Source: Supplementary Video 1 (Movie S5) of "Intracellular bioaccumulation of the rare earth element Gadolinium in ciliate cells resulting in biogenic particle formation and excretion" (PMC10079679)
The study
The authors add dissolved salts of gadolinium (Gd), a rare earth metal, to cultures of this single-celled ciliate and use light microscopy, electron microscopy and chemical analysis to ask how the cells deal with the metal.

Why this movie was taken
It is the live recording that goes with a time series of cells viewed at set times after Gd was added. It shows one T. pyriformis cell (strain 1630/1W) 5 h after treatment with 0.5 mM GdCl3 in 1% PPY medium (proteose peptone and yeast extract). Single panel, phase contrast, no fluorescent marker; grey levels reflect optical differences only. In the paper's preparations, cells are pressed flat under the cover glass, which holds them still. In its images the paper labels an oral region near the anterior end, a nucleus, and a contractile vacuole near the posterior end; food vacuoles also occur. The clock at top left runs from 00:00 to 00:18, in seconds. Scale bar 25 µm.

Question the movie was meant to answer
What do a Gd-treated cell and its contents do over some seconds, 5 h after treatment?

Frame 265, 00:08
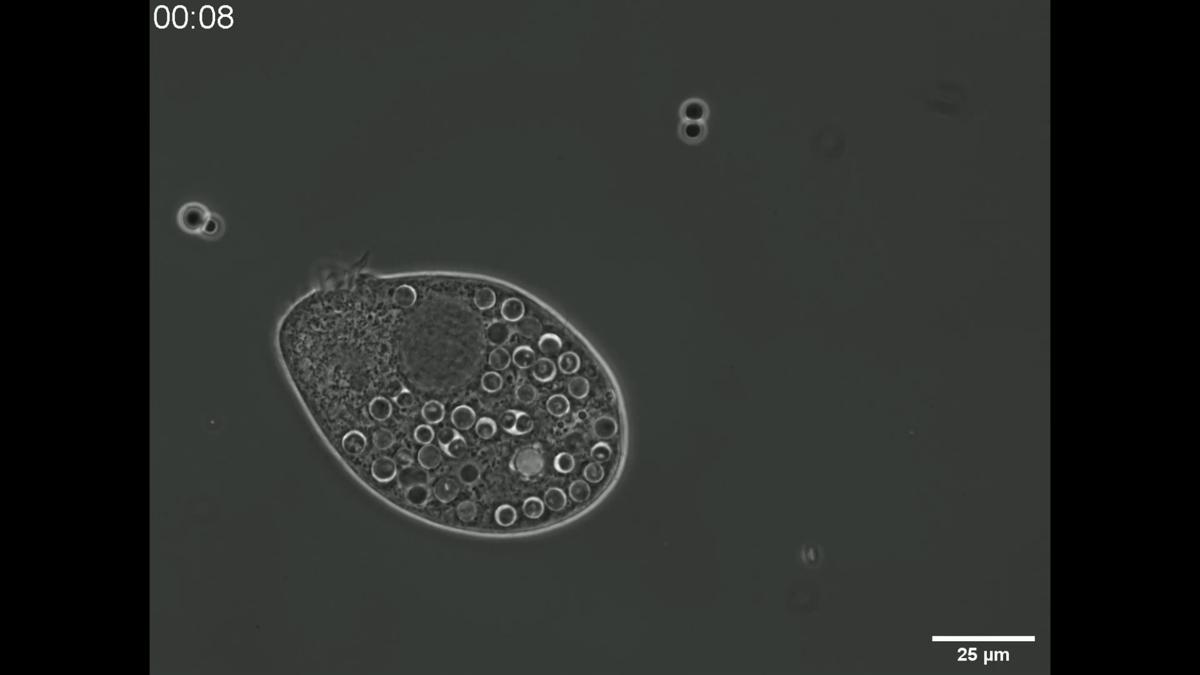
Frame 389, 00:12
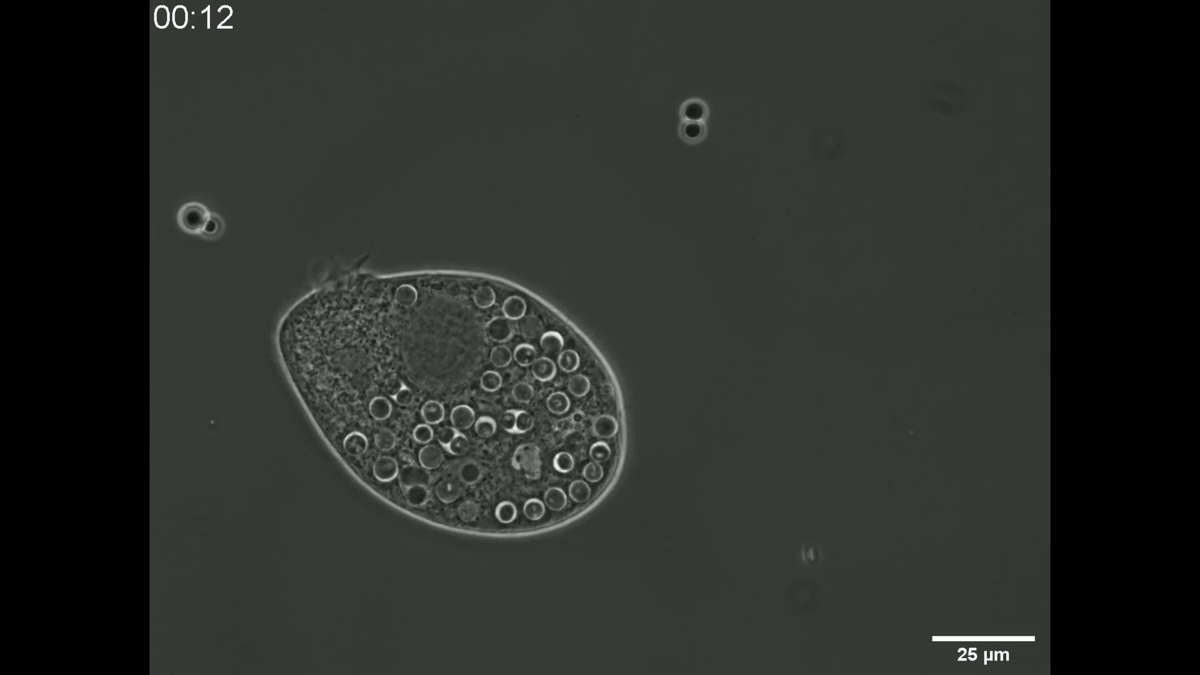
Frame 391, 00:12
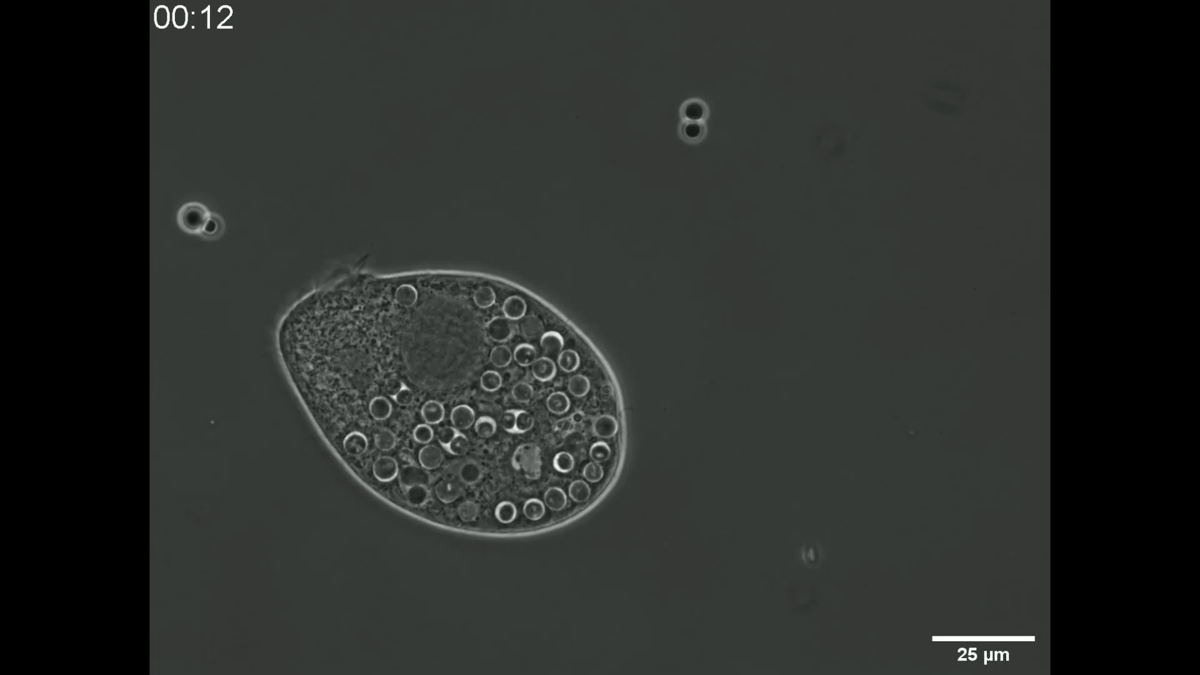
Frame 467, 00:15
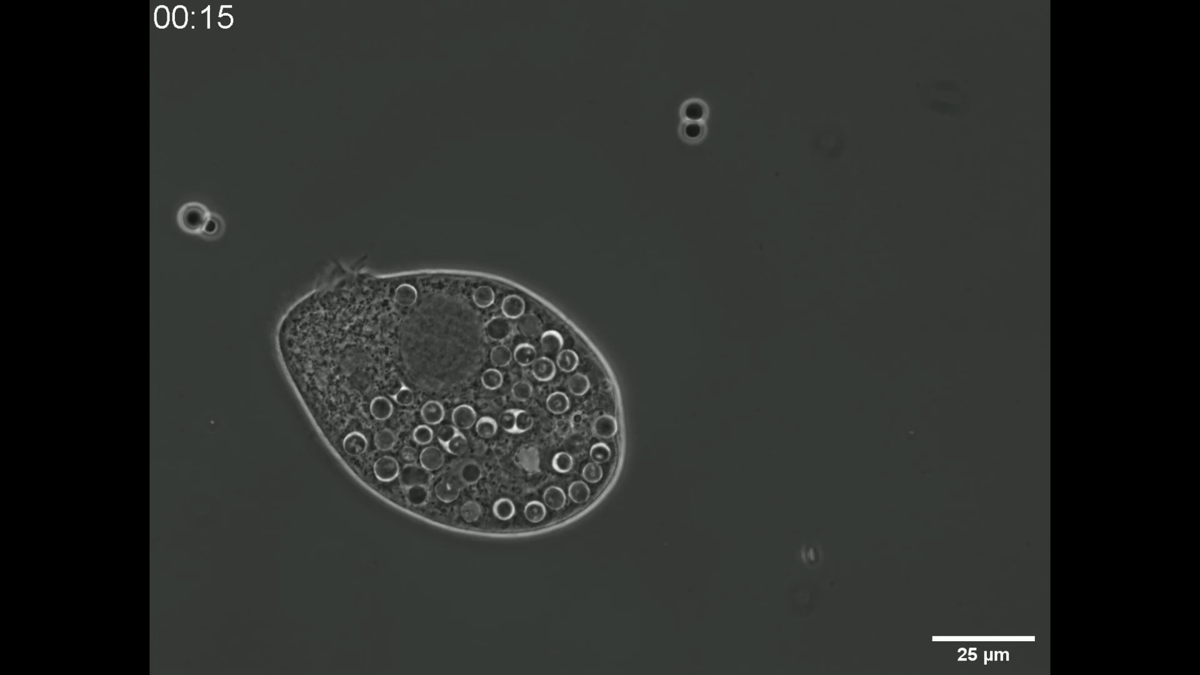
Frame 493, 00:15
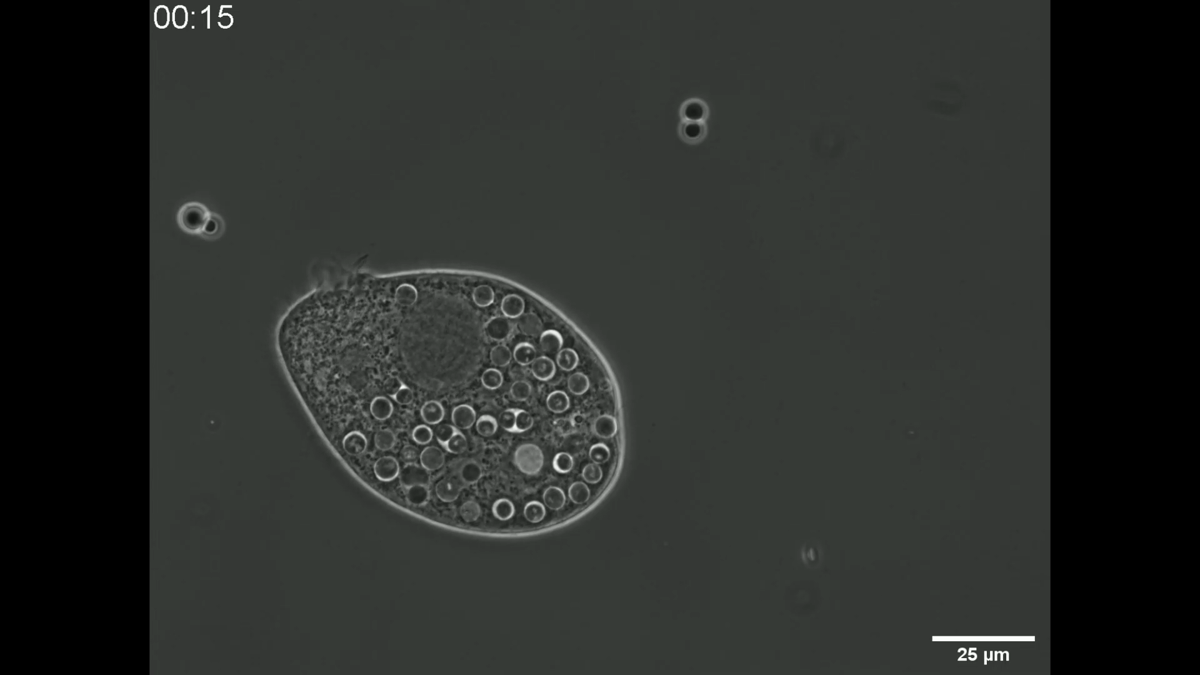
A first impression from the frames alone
The cortex is drawn in to a nearly stationary vacuole before egestion, first in steps and then as an accelerating creep. Seen: the kymograph shows the posterior margin stepping inward near frame 210 and again, partly reversibly, near frame 292. It then creeps in steadily, and the creep steepens from about frames 515-540 until the sphere leaves near frame 565. Over this time the vacuole hardly moves while the margin flattens onto it. Known: in Tetrahymena, spent phagosomes dock and fuse at the cytoproct. Inference: the vacuole may be anchored inside the cell, with the cortex pulled or zipped onto it, rather than being carried to a passive exit. The change from steps to smooth creep coincides with a bright contact line appearing between margin and vacuole, so contact may switch the mechanism. The cell is flattened, which could exaggerate the shape change.

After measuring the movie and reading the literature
Cell edge dents onto a stationary waste vacuole
In one squashed Tetrahymena, a waste vacuole held still for about 15 seconds, even while the rest of the cell jerked past it, and the cell edge was drawn about 2.5 micrometres inward onto it before the particle shot out and the edge sprang back.

This is one egestion in one squashed, Gd-treated cell (1 of 1). The paper has no second movie, so whether it happens in untreated or uncompressed cells cannot be tested here, and neither can its cause.

When a ciliate empties a spent food vacuole, the usual picture is of a vacuole travelling to a fixed exit, the cytoproct. Here, in the camera's frame, the vacuole holds still and the cell edge comes to it. The vacuole takes its final place at frames 37-41, stepping about 0.7 µm outward. From frame 201 to 557 the edge beside it goes from 0.3 to 2.6 µm inward, while edge about 20 µm away ends within about 0.2 µm of its start. Along the posterior margin there is a single dent, centred on this site. Nearby vacuoles are carried inward too. At frames 563-567 the particle shoots out, and edge and neighbours spring back, one neighbour by about 1.8 µm.

Two whole-cell jerks provide a natural test. In the first, the median of 560 overlapping cell patches moved 1.00 µm; in the second, the median of 661 moved 0.69 µm. This vacuole moved about 0.1 µm each time, and the only patches moving less than 0.2 µm (2 and 7) were centred on it. Outside particles show at most 0.07 µm of stage drift. A vacuole tied to the cell interior should have ridden along, so the first reader's internal anchor is unlikely. Being held against the glass, directly or through the cortex it is docked to, is the simplest account; it is inferred, and the authors do say the cover glass squashes the cells.

The jerks are also the 'steps' in the original reading. They leave the local dent unchanged (0.41 to 0.43 and 0.80 to 0.78 µm). The dent grows at 0.13-0.25 µm/s from about frame 41, reaching 0.32 µm/s at the end, so no switch at contact is seen.

Against this reading: a noisier circle fit allows up to 0.4 µm of outward drift; the upper flank bulges slowly and does not recover; other vacuoles of similar size are not pinned. Fusion, zippering or a tether between vacuole and pore could each draw the cortex; none is tested.

The source paper reports only excretion at the cytopyge within seconds; all four figures and the supplement were checked. The nearest opened result is Dictyostelium under agarose, where phagosomes become immobile before exocytosis; dent and recoil are what remains new. Classical cytoproct papers were not reachable, so novelty is uncertain.

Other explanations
1. Vacuole anchored to the cell interior (first reader). FOR: mid-cell is nearly still during the slow creep. AGAINST: in 2 of 2 jerks cytoplasm 5-10 µm away moved a median 0.73 and 0.55 µm and the vacuole about 0.1 µm. About 0.1 in simple form.
2. Whole-cell translation or shape change explains everything. FOR: it explains both steps; a slow flank bulge exists and does not recover. AGAINST: the dent is a single minimum at the site and recoils at egestion; flanks return after each jerk. Under 0.05 for the dent, about 0.95 for the steps.
3. Contact switches steps to creep. FOR: the bright line on the vacuole's outer rim strengthens at the first jerk. AGAINST: local creep precedes contact at 0.13 µm/s and runs through it. Under 0.1.
4. Vacuole pushed out through passive cortex. FOR: relative to the posterior cytoplasm it does advance outward. AGAINST: a push would bulge the margin out; it moves in, with its neighbours. About 0.05. A tether pulling vacuole and pore together remains compatible with the best explanation.
5. Focus or halo artefact, or stage drift. AGAINST: n1, p8 and p9 move in and recoil with the edge; outside particles drift at most 0.07 µm. Under 0.05.

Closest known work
Nearest: PMC2796722 (opened; Dictyostelium). Same: in cells confined under agarose a bulky phagosome becomes immobilised while the cell tries to move, and is then exocytosed. Differs: an amoeba without a cytoproct, premature exocytosis over minutes. Left as new: the local inward dent of the margin, its steady growth and its recoil, at a ciliate cytoproct; not in the passages read.
PMC10565251 (opened; Tetrahymena CdaH): says only that spent food vacuoles are egested at the posterior cytoproct, in the passages returned.
PMC12528659 (opened; T. pyriformis and influenza virus): no match for cytoproct, cytopyge, egest or exocyt.
PMC11839807 (P. bursaria digestive vacuoles; search excerpt only, not opened).
Older cytoproct studies in Tetrahymena and Paramecium (recalled) were searched for and not found in the open collection. They may already describe this, so novelty is uncertain.

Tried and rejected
Phase correlation on external particles failed (20-30 px jumps or stuck values); template matching replaced it. Radial outline tracking failed near the mouth and at the left edge. Early docked-vacuole trackers lost lock or misfitted before about frame 113; replaced by segment-wise template tracking and a rim fit, which disagree by about 0.3-0.4 µm over long spans. The first zoom was aimed at the wrong margin.
Side lead, not claimed: contractile-vacuole systoles fall at about 21, 115, 191, 275, 359, 433, 528; jerks begin at 37, 207, 289, i.e. 14-16 frames after 3 of 7 systoles. Post hoc.
Local-step, contact-switch and interior-anchor readings rejected.

